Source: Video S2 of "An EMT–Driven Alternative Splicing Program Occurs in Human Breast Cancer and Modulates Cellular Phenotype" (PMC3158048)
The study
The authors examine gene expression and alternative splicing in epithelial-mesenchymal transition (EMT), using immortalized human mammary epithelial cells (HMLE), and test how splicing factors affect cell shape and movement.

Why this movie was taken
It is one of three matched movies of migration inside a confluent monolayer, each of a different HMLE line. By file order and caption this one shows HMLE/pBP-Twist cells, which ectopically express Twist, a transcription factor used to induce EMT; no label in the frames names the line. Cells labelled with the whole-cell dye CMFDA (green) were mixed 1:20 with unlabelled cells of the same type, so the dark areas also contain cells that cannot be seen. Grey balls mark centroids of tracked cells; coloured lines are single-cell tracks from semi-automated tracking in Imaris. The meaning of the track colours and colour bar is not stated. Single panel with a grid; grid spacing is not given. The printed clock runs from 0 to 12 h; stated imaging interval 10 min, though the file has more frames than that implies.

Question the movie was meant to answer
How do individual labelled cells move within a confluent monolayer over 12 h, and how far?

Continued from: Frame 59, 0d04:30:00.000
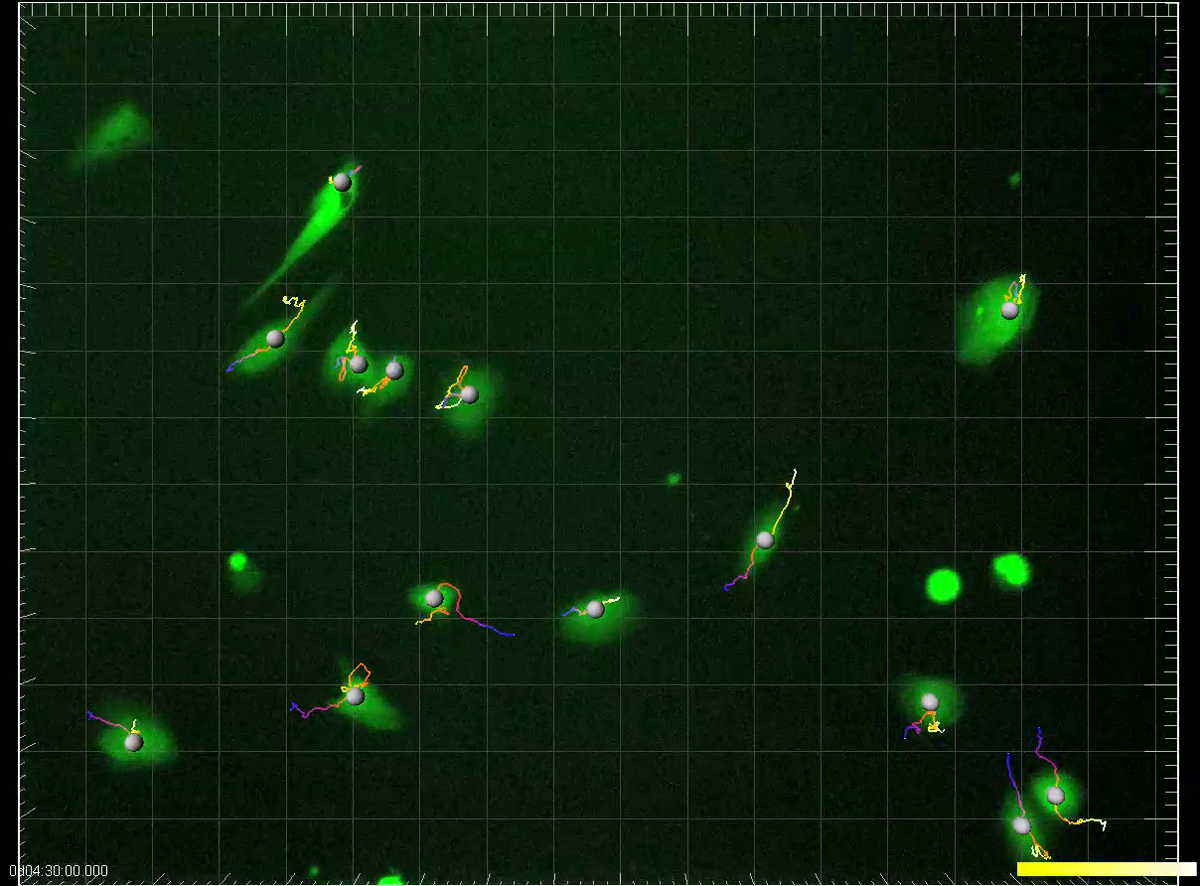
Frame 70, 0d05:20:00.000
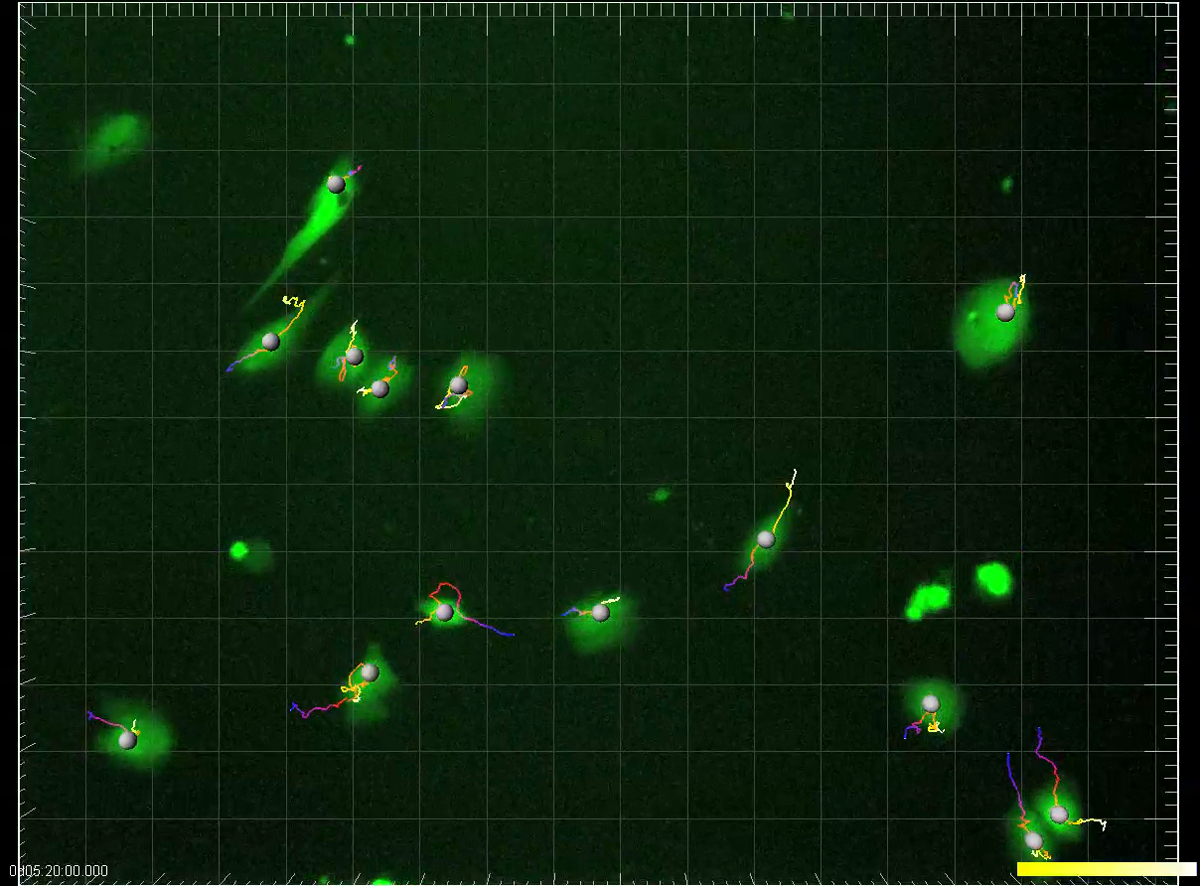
The round untracked cell finally breaks its long stasis: after staying smooth for over five hours, it changes within about 10 minutes from a ball into a row of unequal lobes strung along one axis, with a faint halo. Lobes can come from cortical blebbing as a cell cleaves, from a detached cell starting to re-spread, or from fragmentation in apoptosis. Elongation along a single axis fits cleavage or re-spreading at least as well as fragmentation, but no furrow yet separates two similar halves, so the cause is open without a DNA or caspase marker. Its lobed neighbour drifts only slightly.

The lower-left cell now abandons its old axis. Its anchored process withdraws while the body moves about two-fifths of a grid square toward the newer extension, so the second front apparently won, probably as the old adhesions released.

The middle cell reverses, edging back toward its former partner. In the group of three, one cell moves down past its neighbour while the others shift the opposite way, weakening local coupling. The lower-right pair moves together again. The upper-right cell broadens and rounds, holding its place.

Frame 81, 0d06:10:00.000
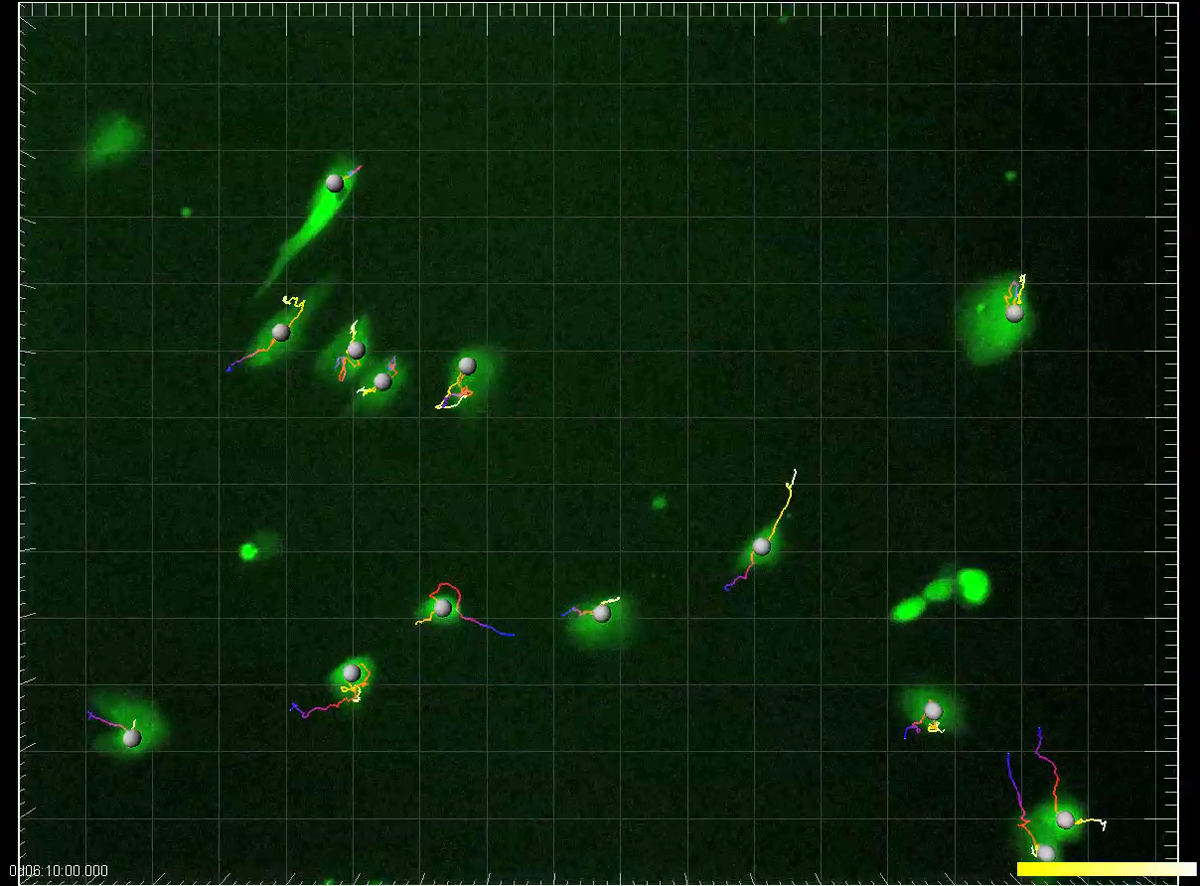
The lobed-up round cell now looks like one cleaving in two. About 10 minutes after the lobes appear, a neck cuts it into two bodies of roughly 4:3 area; these become smooth within another 10-20 minutes, stay side by side and lengthen instead of breaking into more pieces. The early lobes were probably surface blebbing around cytokinesis, after a long delay in the rounded state. One body ends up dimmer and neither has clearly spread, so unequal division, incomplete cleavage or slow fragmentation remains possible without a DNA marker. The lobed neighbour drifts away, then back against the pair.

The lower-left cell pulls in its broad rear and its pointed extension, becoming compact while shifting about a quarter of a square sideways. So the second front, like the first, did not last.

The upper-left spindle's process tip now withdraws while its body stays put, so this anchor can release without forward movement. The spindle below it and the three neighbours edge the same way, restoring possible local coupling or shared crowding. The lower-right pair also travels together, oppositely. At the far left, two lobes reappear as the overlapping bodies begin to slide apart.

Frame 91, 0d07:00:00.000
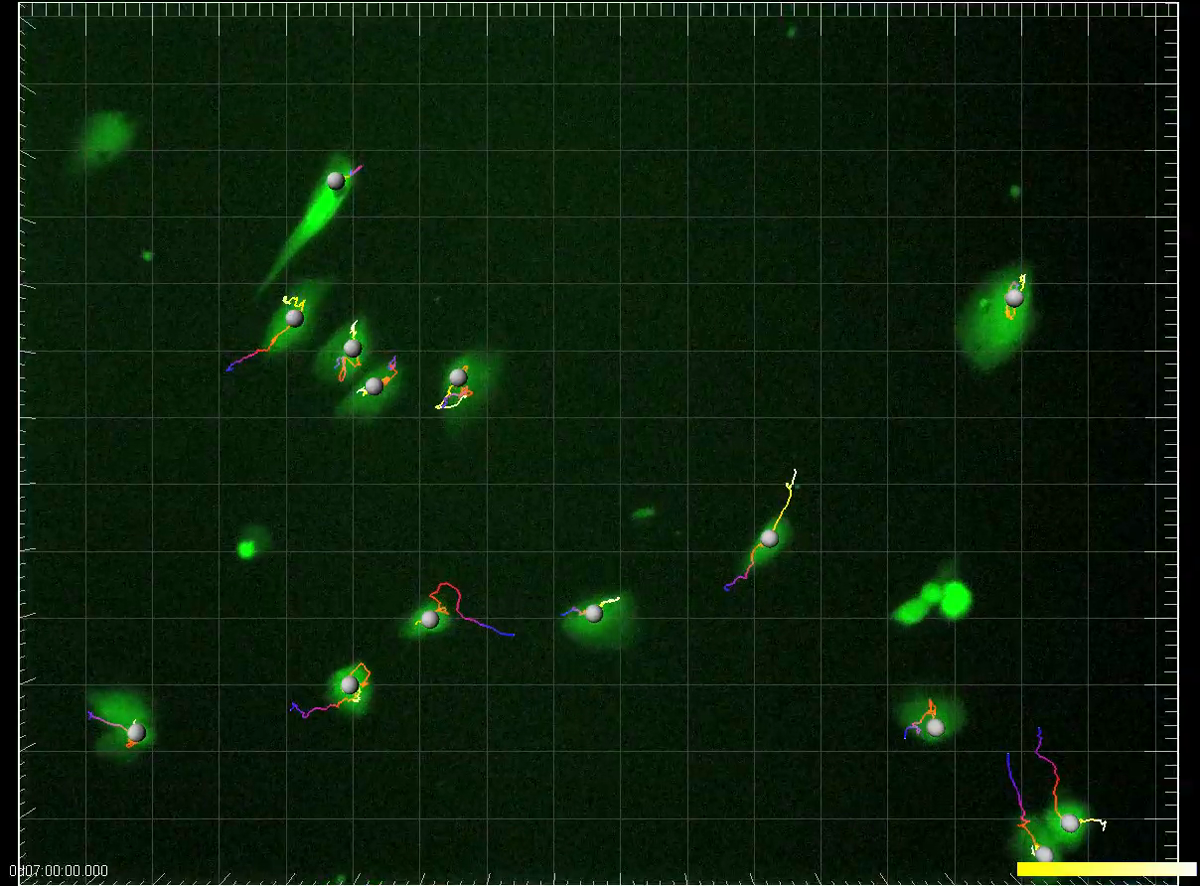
The Twist cells still work singly, and neighbours that edged together last time now part. The cell below the upper-left spindle advances about a third of a grid square along its long axis, while two of the three cells beside it slip the opposite way, again weakening local coupling. That upper-left spindle hardly moves.

The middle cell regains polarity: it lengthens from its compact form and moves about a quarter of a square away from its former partner, undoing its earlier reversal. Rounding here is apparently a pause for re-polarizing. The lower-left cell stays compact and backtracks without a stable front. The upper-right cell narrows and pushes one end outward while its opposite end holds, so this is elongation more than translocation.

The presumed daughters still have not spread. One becomes smaller and rounder late in the interval as the lobed cell drifts against it, leaving overlap, shrinkage in apoptosis, or a failed division possible.

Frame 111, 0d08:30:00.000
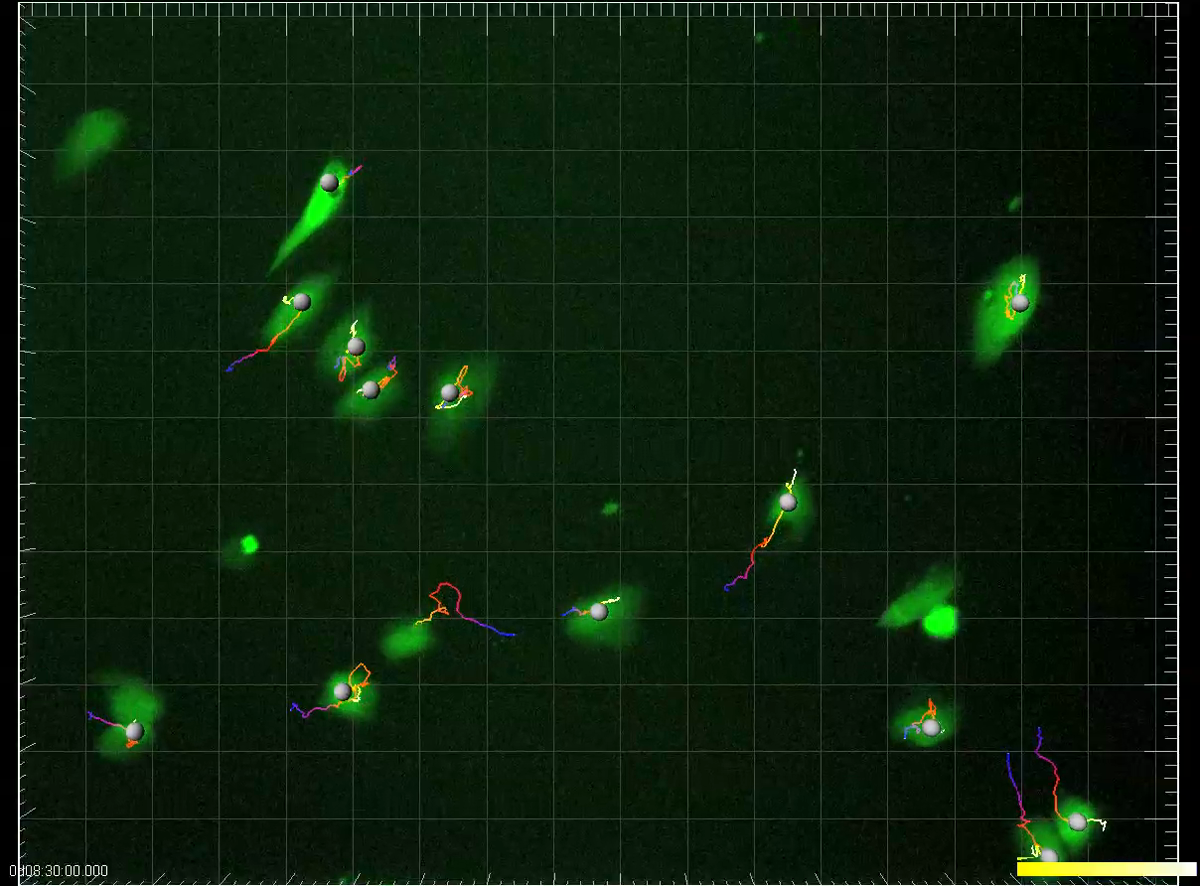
The Twist cells still migrate singly, and one now shows how far sustained polarity can carry a cell through the packed layer. The spindle beyond the middle cell's former partner advances about 0.6 grid square along its long axis, mostly after the first half hour, then broadens. It probably keeps a stable front while displacing unlabelled neighbours. The middle cell also moves on, about 0.4 square away from its former partner, which hardly shifts; its centroid marker is lost, so its track understates its travel.

The presumed daughters stop looking like two. The neck between them fills in over the first hour, and the compact bodies dim as they flatten into one elongated, adherent-looking form beside the still-round lobed cell. Spreading argues strongly against apoptosis, and the vanished neck suggests that the furrow regressed, although overlap prevents a clear count.

The upper-left spindle's process withdraws further while its body barely moves, so this is shortening rather than translocation. The cell below moves about a quarter square the same way, while another nearby elongates and moves oppositely. The upper-right cell narrows in place, showing that mesenchymal shape alone does not produce travel. At the far left, two labelled bodies now stand clearly apart except at one shared edge.

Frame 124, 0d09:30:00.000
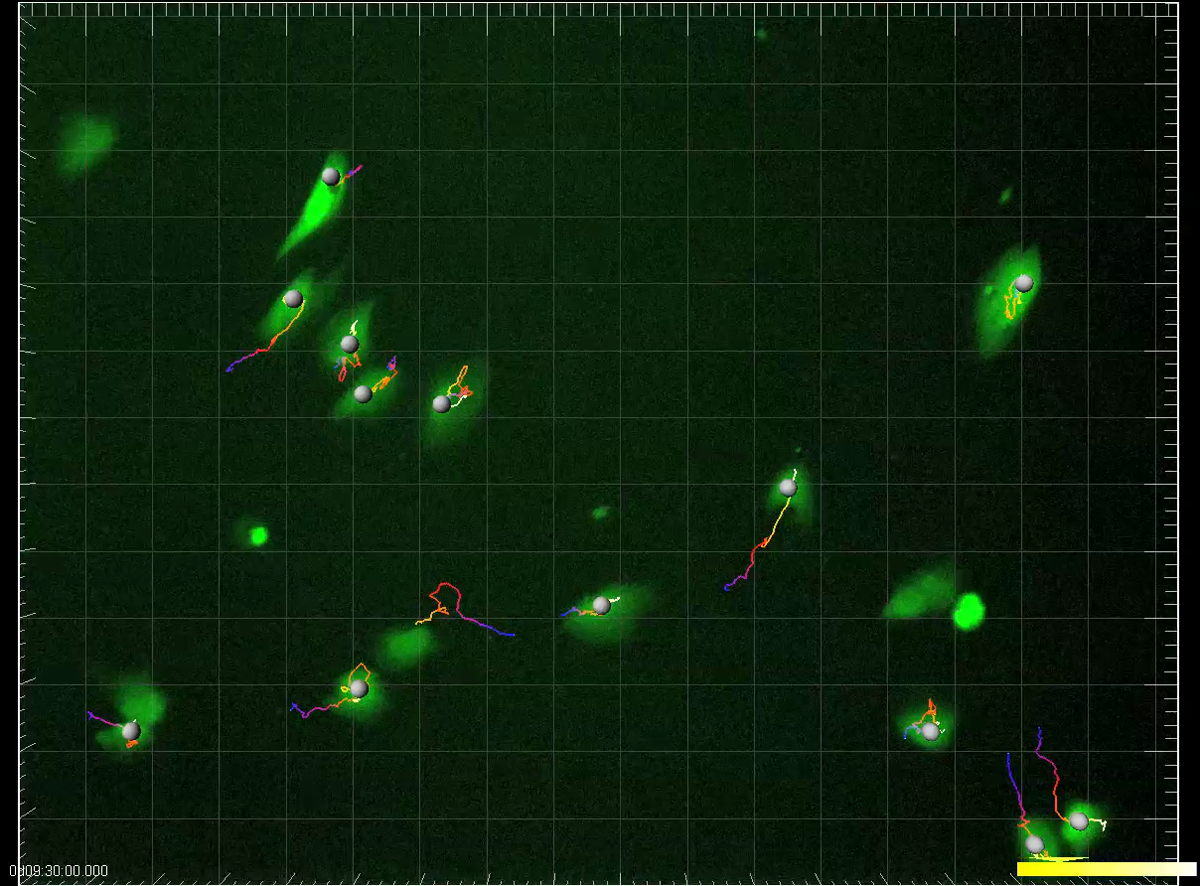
The Twist cells slow further, and most shift less than a quarter of a grid square in this hour. The long-distance spindle still advances along its axis, but only about 0.2 square, so its polarity outlasts its fast run. The middle cell barely moves on. In the lower right, the slender cell edges back while its compact partner stays nearly still, and a gap opens between them, so their contact is again readily released.

The lobed cell drifts about 0.4 square away and uncovers one continuous, elongated body with no neck where two daughters might have been hidden. Its spread form again argues against apoptosis, and its unbroken outline against a completed division: it probably began cytokinesis and re-fused, though two flattened daughters may overlap.

The upper-left spindle keeps withdrawing its process with little body movement. The cell below narrows, draws back slightly and leaves a faint projection toward that spindle's rear, either a new protrusion or a retracting edge.

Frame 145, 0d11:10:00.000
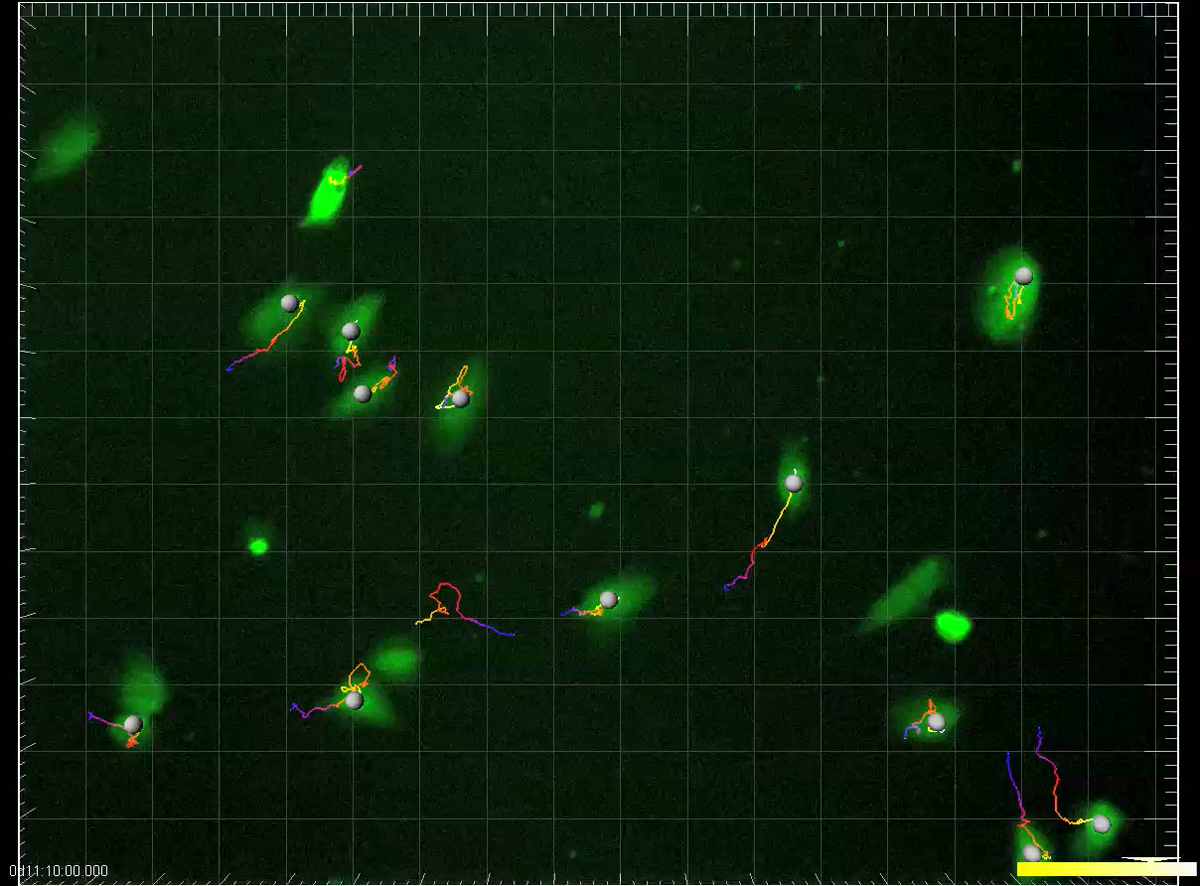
The Twist cells now mostly change shape rather than travel, with few moving more than about 0.3 grid square in 100 minutes. The clearest shape change is in the formerly lobed-up round cell: it lengthens steadily into one smooth, tapered spindle with a fine leading or trailing tip. This makes re-attachment of a single cell, or a division whose furrow regressed, likelier than two complete daughters. The untracked cell near the upper-left edge now pushes its tip out by about 0.4 square while its body follows by less, so this front is advancing and no longer just an anchor.

The upper-left spindle pulls in its process by about half a square, leaving a short body that has hardly advanced. The cell below withdraws its faint projection and broadens, so that projection did not become a lasting front. The long-distance spindle narrows and nearly stalls; its rear probably catches up with a front that is now slow or blocked.

In the lower right, the compact cell moves about a third of a square away from its slender partner, so the gap widens. The lower-left cell, now close beside the middle cell, regains a pointed extension facing away from it, perhaps by contact-induced repolarization.

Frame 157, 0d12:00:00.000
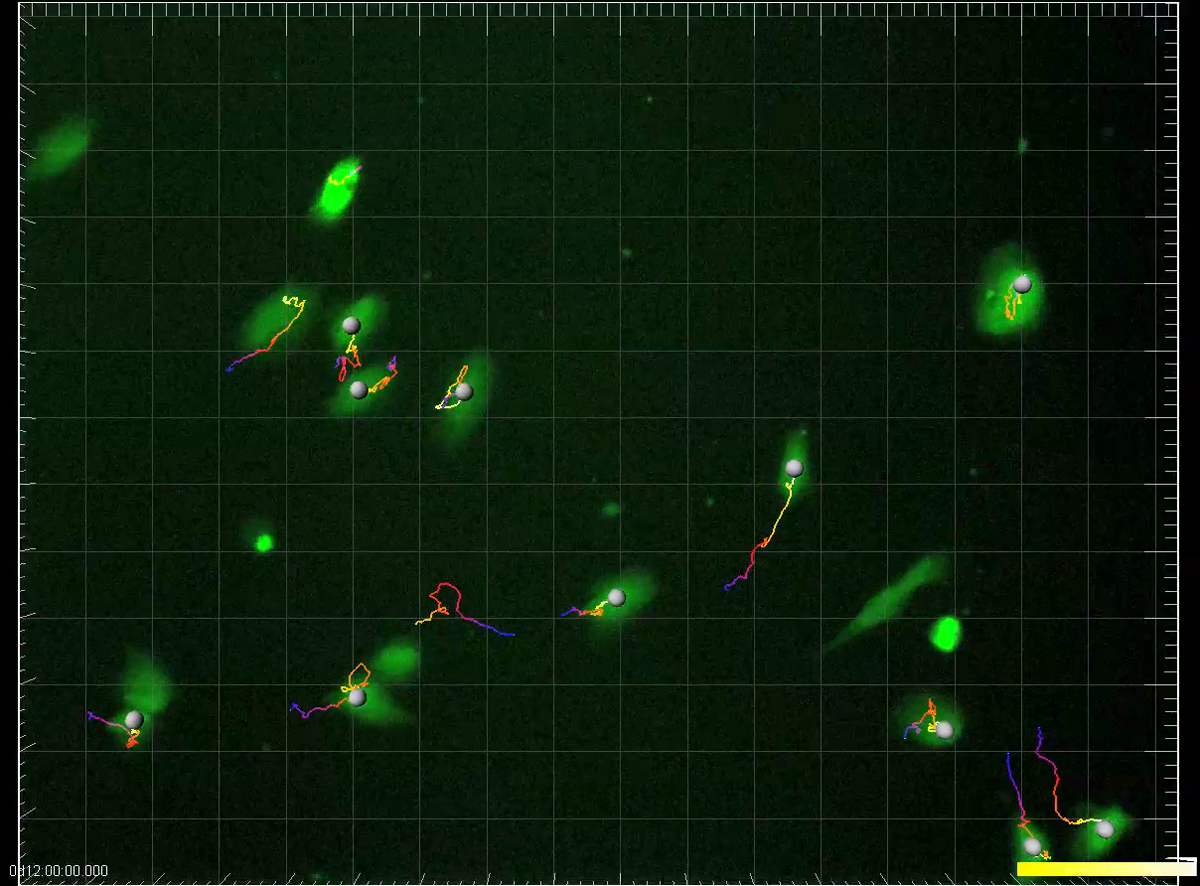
The Twist cells end the 12 hours still remodelling singly, and the cell that rounded, lobed and re-spread is now one continuous mesenchymal spindle. Its thin tip grows steadily outward by about half a grid square while the opposite end holds, so the tip is extending, not trailing. Probably an adhesive rear lets actin and microtubules push a front out while the body narrows. This strengthens a single re-attached cell, or failed division, over two daughters, although overlap cannot be excluded.

The long-distance spindle creeps another 0.2 square along its axis, so its earlier near-stall was a slowdown. The lower-right compact cell becomes angular, with a point facing away from its partner, perhaps a new front. Other cells barely move.

Over the whole movie the farthest cells end only about two grid squares from their starts, and the typical tracked cell about 0.7. Independent movement is thus not efficient movement here: polarity rarely persists, and neighbours do not share a direction for long.

